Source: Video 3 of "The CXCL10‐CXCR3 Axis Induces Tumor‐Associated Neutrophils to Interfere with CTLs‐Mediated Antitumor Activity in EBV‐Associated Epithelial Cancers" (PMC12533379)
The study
The authors use patient tumour sections, cell cultures and mice to ask how neutrophils behave in EBV-associated nasopharyngeal and gastric cancers, and whether neutrophil extracellular traps (NETs, released DNA fibres carrying granule proteins) affect T cell killing of tumour cells.

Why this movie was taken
It is one of eight time-lapse videos of NET formation in vitro. Neutrophils freshly isolated from healthy human blood were set in a Matrigel/PureCol matrix and covered with supernatant from EBV-negative (HK1, AGS) or EBV-positive (HK1-EBV, AGS-EBV) cancer cells, with or without DNase I, which digests DNA. The caption does not say which condition this is, and no label shows it. Green is SYTOX Green, a DNA dye that does not enter intact cells; the grey image appears to be transmitted light. Single panel. Z-stacks were taken every 10 min for 4 h (25 frames). No scale bar or clock.

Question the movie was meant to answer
Does the SYTOX Green signal change over 4 h in this condition, and if so when, where and in what form?

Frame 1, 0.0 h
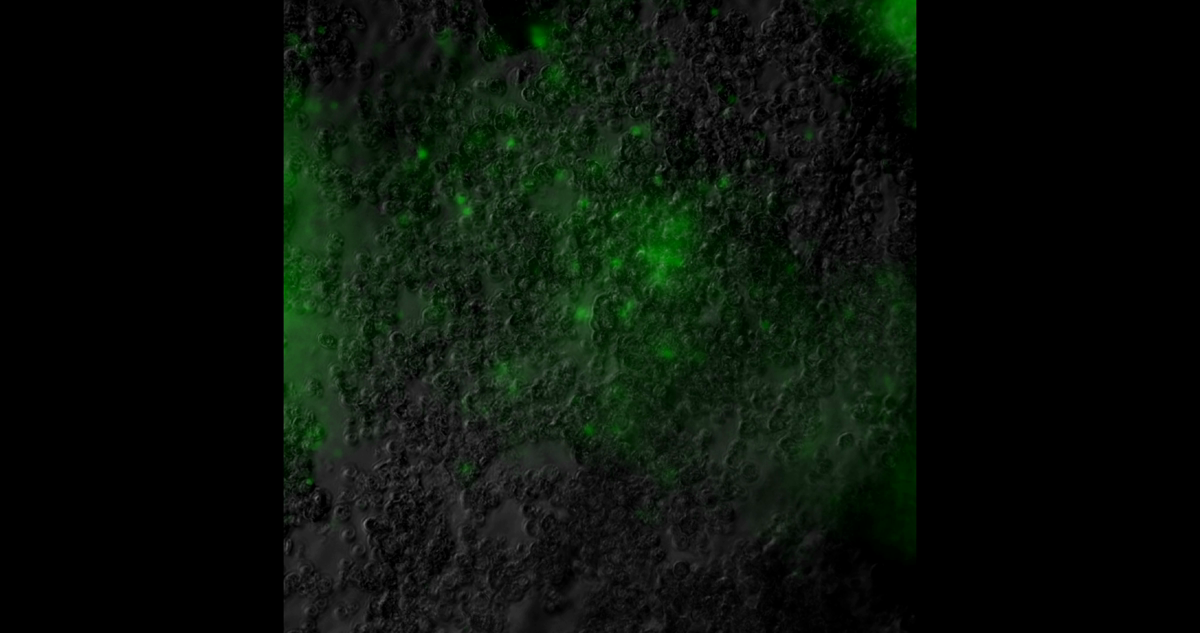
Freshly isolated human neutrophils are packed as round cells in a Matrigel/collagen matrix, bathed in tumour-cell supernatant that may carry signals to them. In NET formation as known from other work, an activated neutrophil decondenses its lobed nucleus, helped by oxidants, elastase and often histone citrullination by PAD4. Its nuclear envelope and then its plasma membrane break, and chromatin spills out carrying granule proteins that can trap microbes or affect neighbouring cells. SYTOX Green becomes bright on DNA it can reach, so it reports both released chromatin and nuclei inside leaky, dying cells; only form and timing help separate them. The experiment asks whether the supernatant drives this release over 4 h, and DNase I, if present, would digest exposed fibres.

At the start, most neutrophils still exclude the dye, as the many outlined cells without their own nuclear signal show. A scattered minority give compact, roughly cell-sized spots, probably neutrophils that lost membrane integrity during isolation or embedding. A hazier patch lies among the central cells, and broad diffuse signal lies along the margins. These could be DNA already released, dead cells above or below focus, or dye background in the gel. No clear fibres are resolved, so this is a baseline with some accessible DNA, not evidence of NETs.

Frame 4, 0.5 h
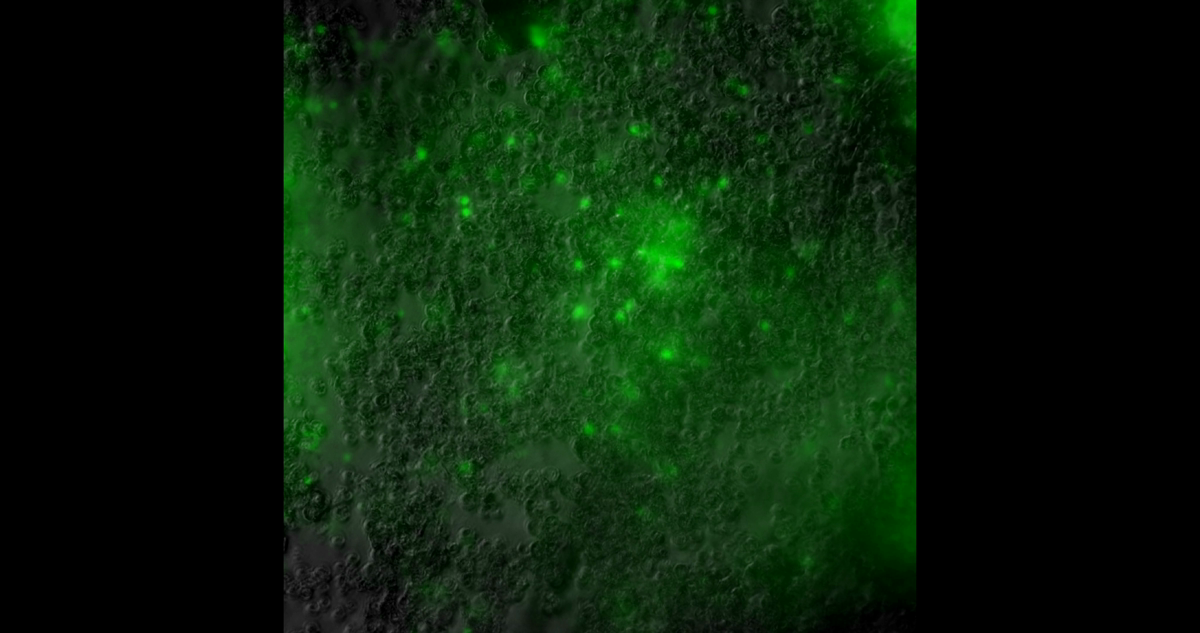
Over the first half hour, SYTOX Green reaches more DNA or binds it more fully, but few additional neutrophils seem to become permeable. Most of the brightening is in nuclei that were already stained: isolated compact spots gain about half again in contrast, nearly all in place, with only a few newly distinct. The haze rises steadily and spreads into previously dark regions, including gaps without cells. That broad, gradual pattern is probably dye penetrating and equilibrating in the gel, with out-of-focus light contributing; dispersed soluble DNA could add to it.

The central patch brightens without widening, and the short bar already within it at the start becomes clear. It may be chromatin from cells that have already lysed, or adjacent dead nuclei blurred together; no fibres extend from it.

The unstained neutrophils are rearranging. About a third of the cell layer no longer matches itself after the first 10 min, and about a quarter after each of the next two steps, as expected of crawling cells, though settling of the gel or focus may contribute. Most stay round and lack a distinct nuclear signal. In other work, PMA-driven NETosis appears only after about 1.5 h (PMC5423591), so a rise this early and this uniform is weak evidence that the supernatant has triggered it.

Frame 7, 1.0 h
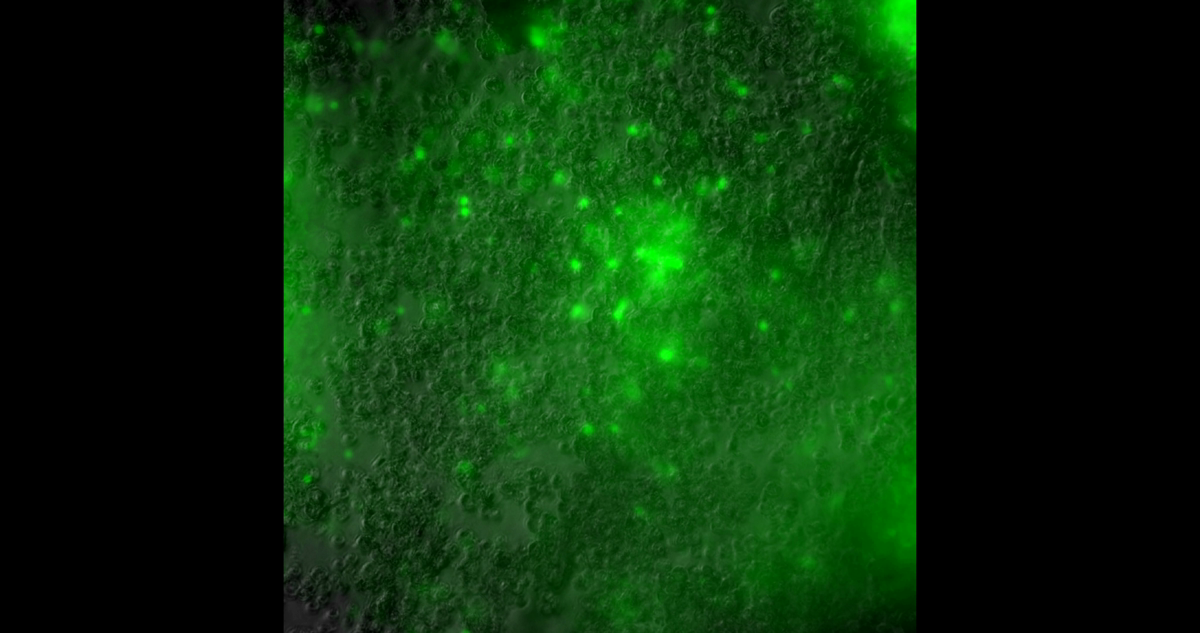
The neutrophils are still mostly alive and some still move, while a small group among the central cells exposes more DNA. The layer is rearranging less than before: only about one-sixth of it now fails to match from one 10 min step to the next, while nearly half stays closely in place, so many cells have probably settled in the matrix. One stained nucleus near the central patch moves nearly a cell width toward it, about half of that in the last 10 min, while stained neighbours stay put; motile cells probably push it.

The central patch brightens at each step, its bar broadens and merges with the surrounding haze, and by about 0.8 to 1.0 h a faint fuzzy area appears just beside it, beyond its earlier outline. Decondensing chromatin spreading from lysed cells could do this, but so could more dye reaching dead cells out of focus; no fibres are resolved. Elsewhere, a few faint spots become distinct, so some more cells may be losing membrane integrity.

The haze still climbs, strongest toward one margin and also across cell-free gaps. Isolated nuclei that were stained from the start also keep brightening, so slow dye entry remains likely, but soluble DNA cannot be excluded.

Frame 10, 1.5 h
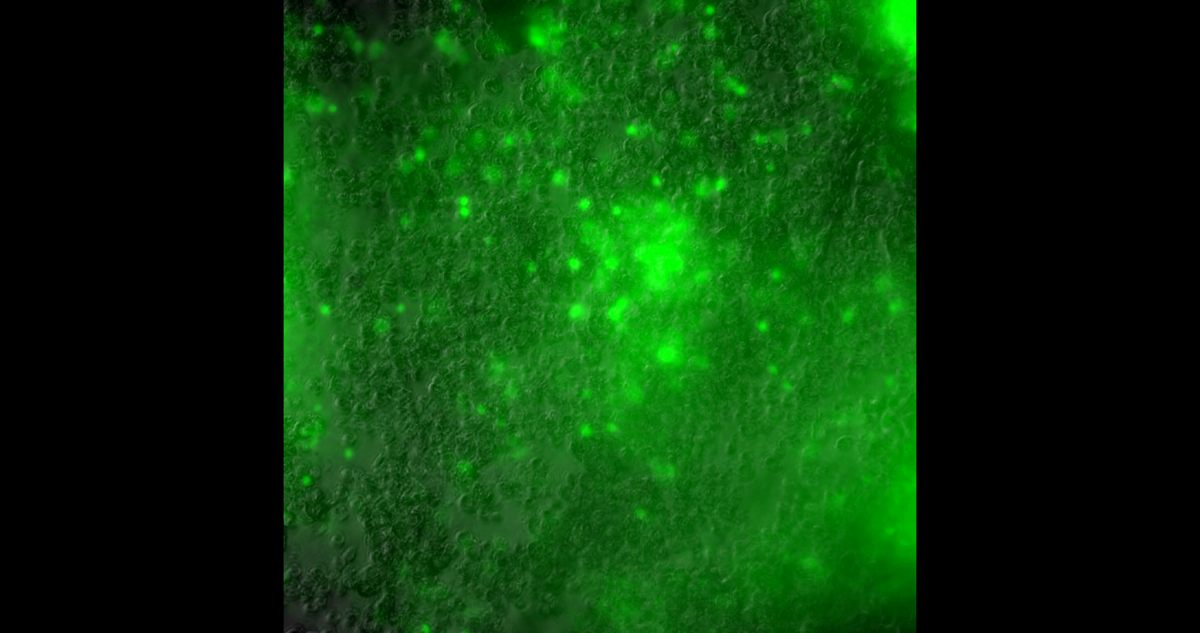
Exposed DNA keeps increasing, most strongly around cells that had already lysed, while most neutrophils still exclude the dye. In the central group, the bar and its surrounding haze fill in step by step into one broad bright mass, and fuzzy signal strengthens among the neighbouring cells. Chromatin swelling out of lysed cells, or adjacent cells becoming permeable in turn, would both fit; the core is now too bright to show internal structure.

Several compact nuclei elsewhere gain a dimmer partner or short extension, giving cell-scale pairs and smears. These are probably neighbours newly losing membrane integrity, or chromatin beginning to spread; none lengthens into a clear fibre. A few faint isolated spots also sharpen, so permeabilization is continuing slowly.

One stained nucleus near a margin shifts about a cell width, mostly in the first 10 min, then stops, again suggesting that live neighbours push dead material. The broad haze still rises, so dye equilibration remains a competing explanation for part of the gain.

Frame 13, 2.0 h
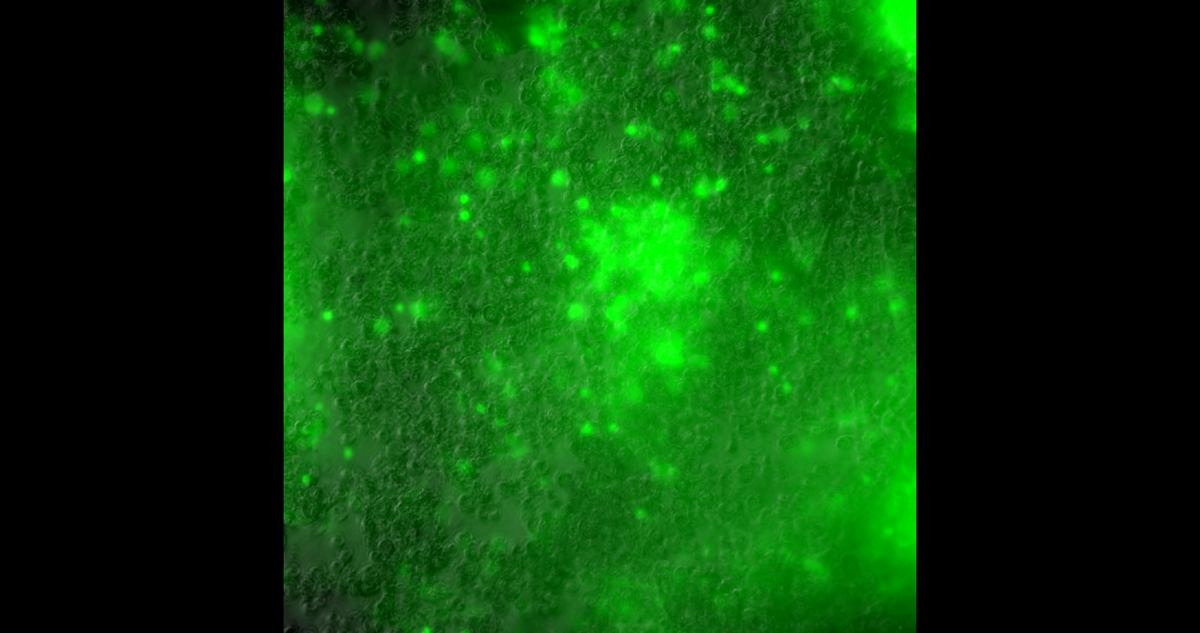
The central group is now exposing DNA over a wider area. Its bright mass spreads sideways into the fuzzy patches among neighbouring cells, with the largest step between about 1.7 and 1.8 h, and by 2.0 h they nearly form one cloud many cells wide. A lysed cell just beyond it also gains a broader halo. Many isolated stained nuclei stay compact meanwhile, so dye equilibration alone explains this local growth poorly. Clustered lysis with chromatin spreading between cells is more likely, perhaps NET release, though no fibres are resolved and glare from brightening, out-of-focus dead cells could enlarge the cloud.

Away from the cluster, a fuzzy cell-sized spot emerges beside a small stained nucleus and strengthens by 1.8 h, probably a newly permeable neutrophil. Two touching stained nuclei separate steadily, probably pushed apart by motile neighbours. Most outlined cells still lack nuclear signal, so lysis remains patchy.

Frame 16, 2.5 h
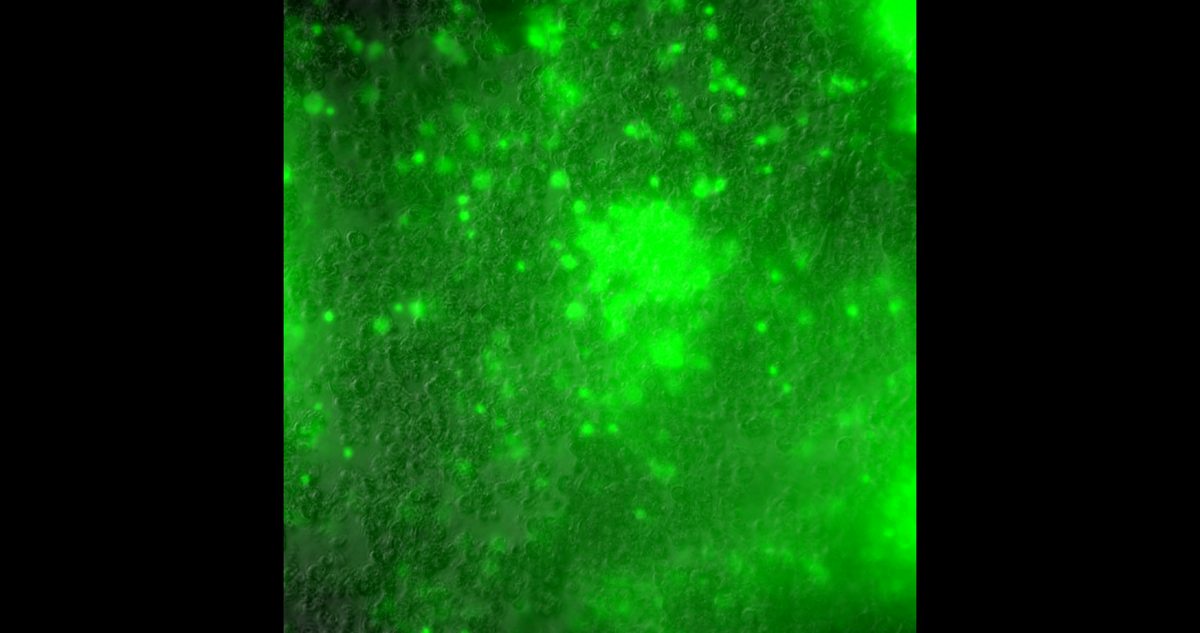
The central group keeps exposing DNA, now mostly by filling in. Its dimmer gaps close between 2.0 and 2.5 h, and the mass absorbs a stained nucleus on its edge, while the lysed cell beyond it changes little. More chromatin swelling out of dead cells, or new lysis among those packed between them, would fit. Isolated nuclei mostly stay compact at similar brightness, which still argues against dye uptake alone, although saturation and glare hide the interior and no fibres are resolved.

A few neutrophils elsewhere probably lose membrane integrity: small spots become distinct above and beside the cluster from about 2.3 h, and weak fuzzy patches strengthen toward one margin. The broad haze there rises only modestly.

Several stained nuclei on one side of the cluster drift steadily away from it, by up to about half a cell width, while those on the opposite side barely move. This shared direction suggests local gel deformation or collective pushing by live neighbours, rather than nuclei moving themselves.

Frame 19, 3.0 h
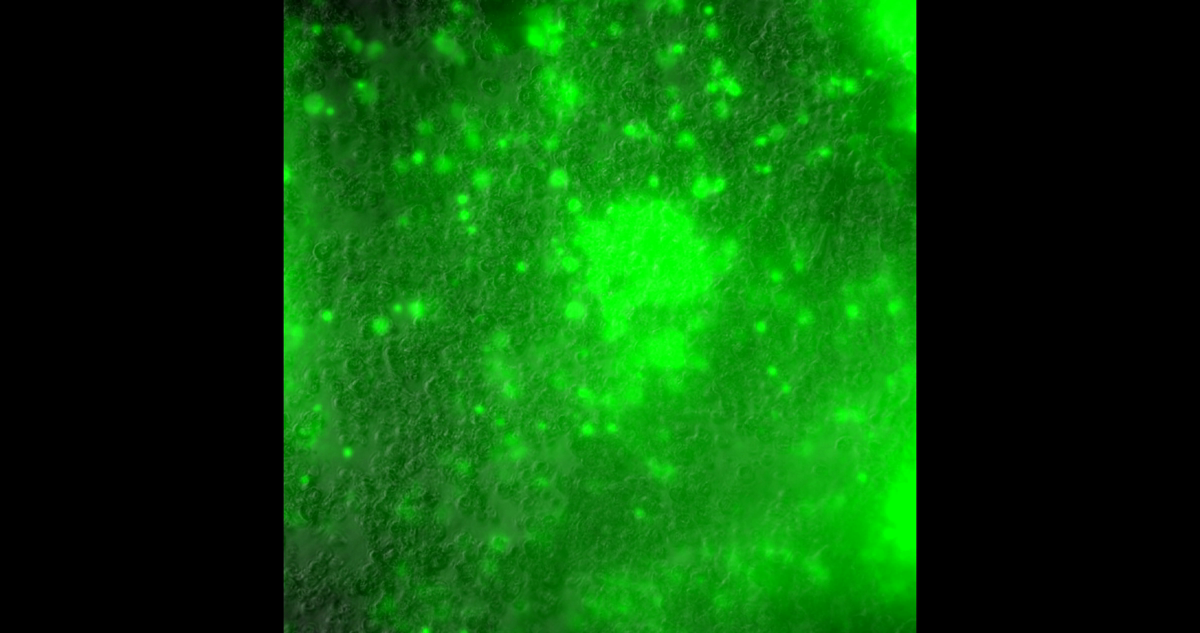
Exposed DNA is still increasing, but the central group now grows slowly compared with its earlier spread. Its remaining gaps fill in, the bridge to the lobe facing the margin brightens, and on the far flank a fuzzy projection strengthens and links to the main mass; that flank advances by less than a cell width and the rest of the outline barely moves. Chromatin loosening or leaking among cells that have already lysed would fit, with perhaps a few newly lysed cells at the flank. Saturation hides the core, so further release there could go undetected, and still no fibres are resolved.

New lysis remains sporadic. By 2.8 h one compact nucleus becomes distinct beside an older fuzzy spot, which brightens with it, and both persist; beside the cluster a fuzzy, cell-sized patch brightens next to a compact stained nucleus. These are probably neutrophils newly losing membrane integrity, though movement into focus could contribute. A few stained nuclei shift or separate, consistent with continued pushing by live neighbours.

Near one margin, a fuzzy patch strengthens into a short, broad bar, and the already bright edge expands. Local DNA release would fit, but the surrounding haze rises too, so out-of-focus dead cells and dye background remain plausible. Most outlined neutrophils still lack a nuclear signal.

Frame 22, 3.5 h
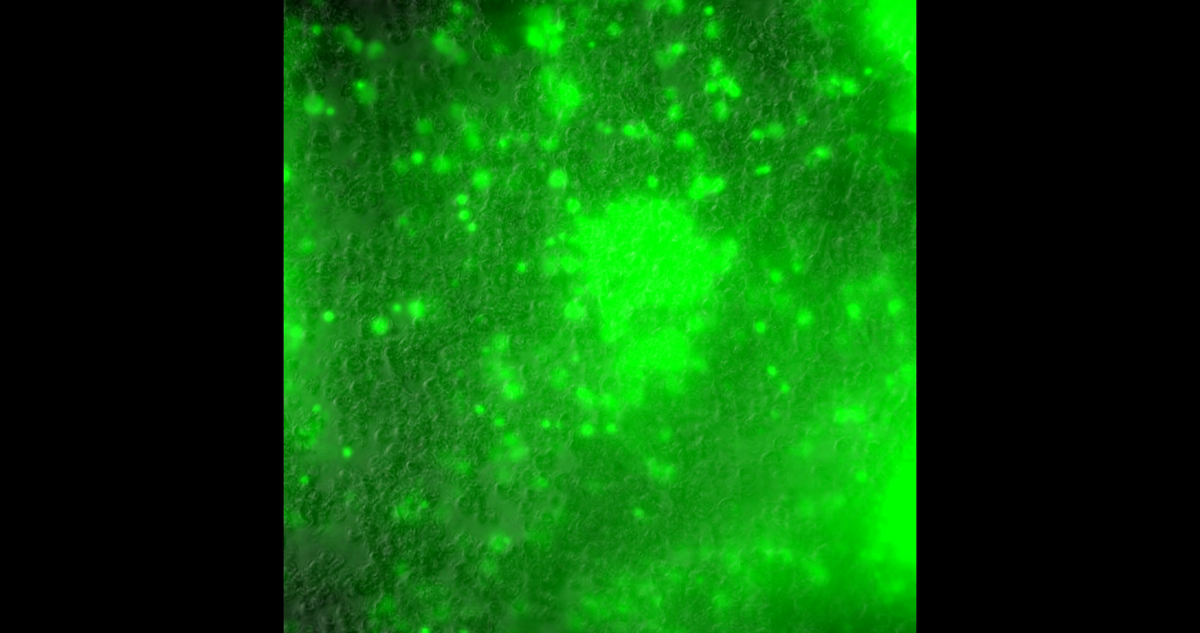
Exposed DNA keeps spreading slowly through the central group. The bridge between its main mass and lower lobe brightens further, and so does the projection already linked to the far flank, while the overall outline barely advances.

Beside the cluster, the fuzzy patch next to a compact nucleus becomes a distinct second body by about 3.2 to 3.3 h. The compact nucleus keeps its place and brightness, so the pair is probably two dead cells, the newer one more diffuse, rather than one nucleus breaking up. A larger round body nearby is briefly notched at 3.3 h, when a cell edge crosses its rim, and is nearly round again by 3.5 h without dimming; a live neighbour probably presses on it or overlies it. No fibres emerge from either.

A few more neutrophils probably become permeable: small spots sharpen beside these bodies and above the cluster by 3.3 h, and older fuzzy patches below it brighten. Elsewhere, two neighbouring stained bodies slide together until they overlap as one elongated signal at 3.5 h, probably pushed into contact.

The saturated edge at one margin expands inward step by step, but the nearby bar hardly changes, so what lies beneath that glare remains unresolved. Most outlined cells still exclude the dye.

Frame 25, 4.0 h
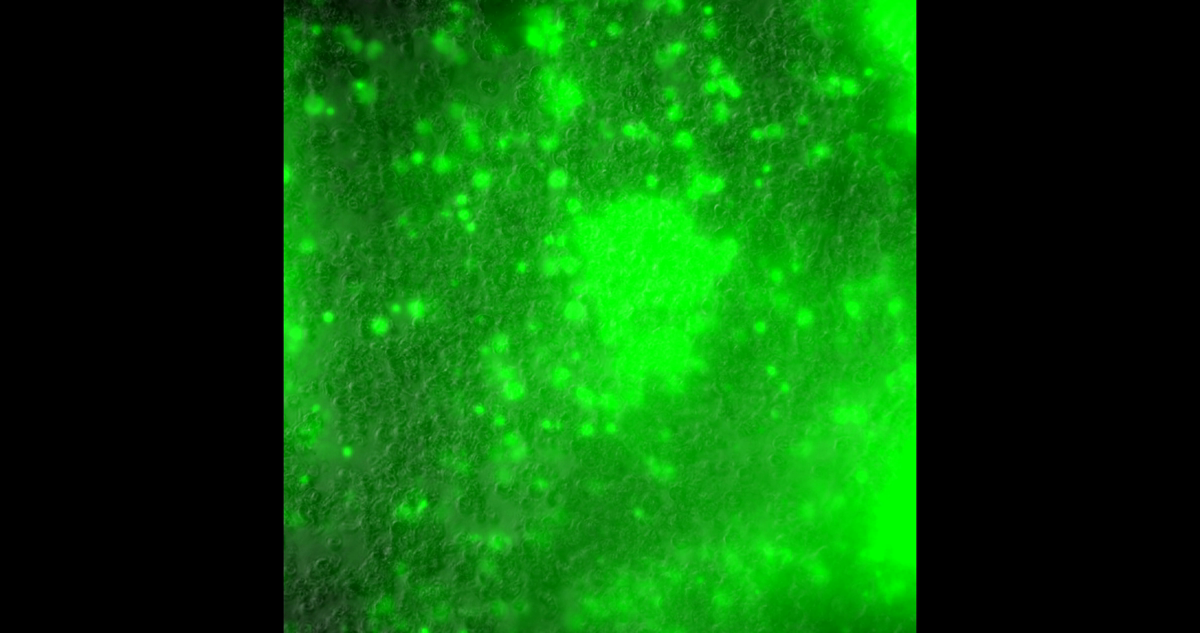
The central group continues to expose DNA at a slow pace. The gap between its main mass and lower lobe fills almost completely by 4.0 h while the outer border barely moves, consistent with chromatin loosening among already lysed cells. Small, round signals sharpen below the cluster and toward one margin by about 3.7 to 3.8 h, so probably a few more neutrophils become permeable.

The two stained bodies that had come to overlap above the cluster separate again by 3.7 h, swung round each other, and stay apart. They are probably two dead nuclei or nuclear fragments that live neighbours shove around.

Over 4 h, most of the SYTOX Green rise is broad haze, roughly four-fifths of the visible gain; the cluster supplies about one-eighth, understated by saturation, and scattered spots the rest. Isolated stained nuclei hardly brighten after 2 h while the haze keeps rising, so late haze is poorly explained by dye entry alone and may include dispersed DNA or dead cells out of focus. Many outlined neutrophils still lack distinct nuclear signal. Clustered lysis with DNA release is likely, but without resolved fibres NETs remain unproven, and the persistent cloud cannot identify the condition.

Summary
Neutrophils can release NETs by decondensing chromatin and rupturing, but SYTOX Green marks any DNA it can reach, including nuclei of cells dying in other ways. At 0 h most neutrophils exclude the dye; a few scattered cells, probably damaged during preparation, and a central patch already expose DNA. By 1.0 h existing stained nuclei and the broad haze brighten, probably largely as dye penetrates the gel. From about 1.0 to 2.0 h the central group exposes more DNA, and its bar, haze and fuzzy neighbours become a cloud many cells wide, with its largest step near 1.7 to 1.8 h. After that the cloud mainly fills its gaps, gains a projection on one flank, and nearly absorbs its lower lobe by 4.0 h. Clustered lysis with loosening chromatin is the likeliest cause. Elsewhere neutrophils probably become permeable a few at a time throughout, while many outlined cells still lack a distinct nuclear signal. The cell layer rearranges most in the first half hour and then settles, as crawling cells embedding in a gel might; some stained nuclei are displaced, probably by live neighbours.

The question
The movie answers partly. SYTOX Green signal clearly rises over 4 h, in three forms. Broad haze, strongest toward the margins, supplies roughly four-fifths of the visible gain and rises throughout. A central cloud expands mainly between the 1.0 and 2.0 h frames, then fills in; it supplies about one-eighth, understated by saturation. Compact and cell-sized spots present at 0 h or added later make up the rest. Early haze fits dye entry, but isolated nuclei hardly brighten after 2 h while haze keeps rising, so dispersed DNA or out-of-focus dead cells probably contribute later. In five other movies of this study (Videos 1, 2, 4, 5 and 6) haze falls, stays near zero, or peaks by about 1 to 1.5 h and then falls, and none develops a saturated cloud. This well is therefore unusual, but one field per unlabelled condition cannot say why. The cloud supports local DNA release; no fibres are resolved, so NETs are not shown. Late scattered death need not be induced, since unstimulated neutrophils also die after about 3 h in culture (PMC5423591). The persistent cloud neither identifies the supernatant nor excludes DNase I.

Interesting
1. Exposed DNA accumulates around an initial focus, and several new spots appear beside older ones. Dying neutrophils may trigger neighbours, as NET-releasing cells do in dense cultures (PMC10980821), or the focus may simply hold more damaged cells. Confidence in the clustering is moderate, in propagation low. Spatial statistics against local cell density, and laser-killing single neutrophils with or without PAD4 or oxidase inhibitors, would test this.

2. Isolated nuclei stay compact for hours, while the cluster becomes diffuse and at least one isolated cell appears at 1.7 h already stained across a whole cell width, about four times the area of its compact neighbour. In NETosis, chromatin fills the cell before the membrane ruptures (PMC6138659), so the broad form fits NETosis better than the compact one, and two kinds of death may coexist. Confidence is moderate, because focus and glare blur shapes. Unsaturated confocal imaging with citrullinated histone H3, elastase and caspase markers could separate them.

3. Some stained nuclei shift, overlap and separate, and between 2.0 and 2.5 h several on one side of the cluster drift away together. Live neutrophils may push dead material, or the gel may deform. Confidence in the movement is fairly high, in its cause low. Embedded beads, a live-cell label and an actin inhibitor would distinguish them.

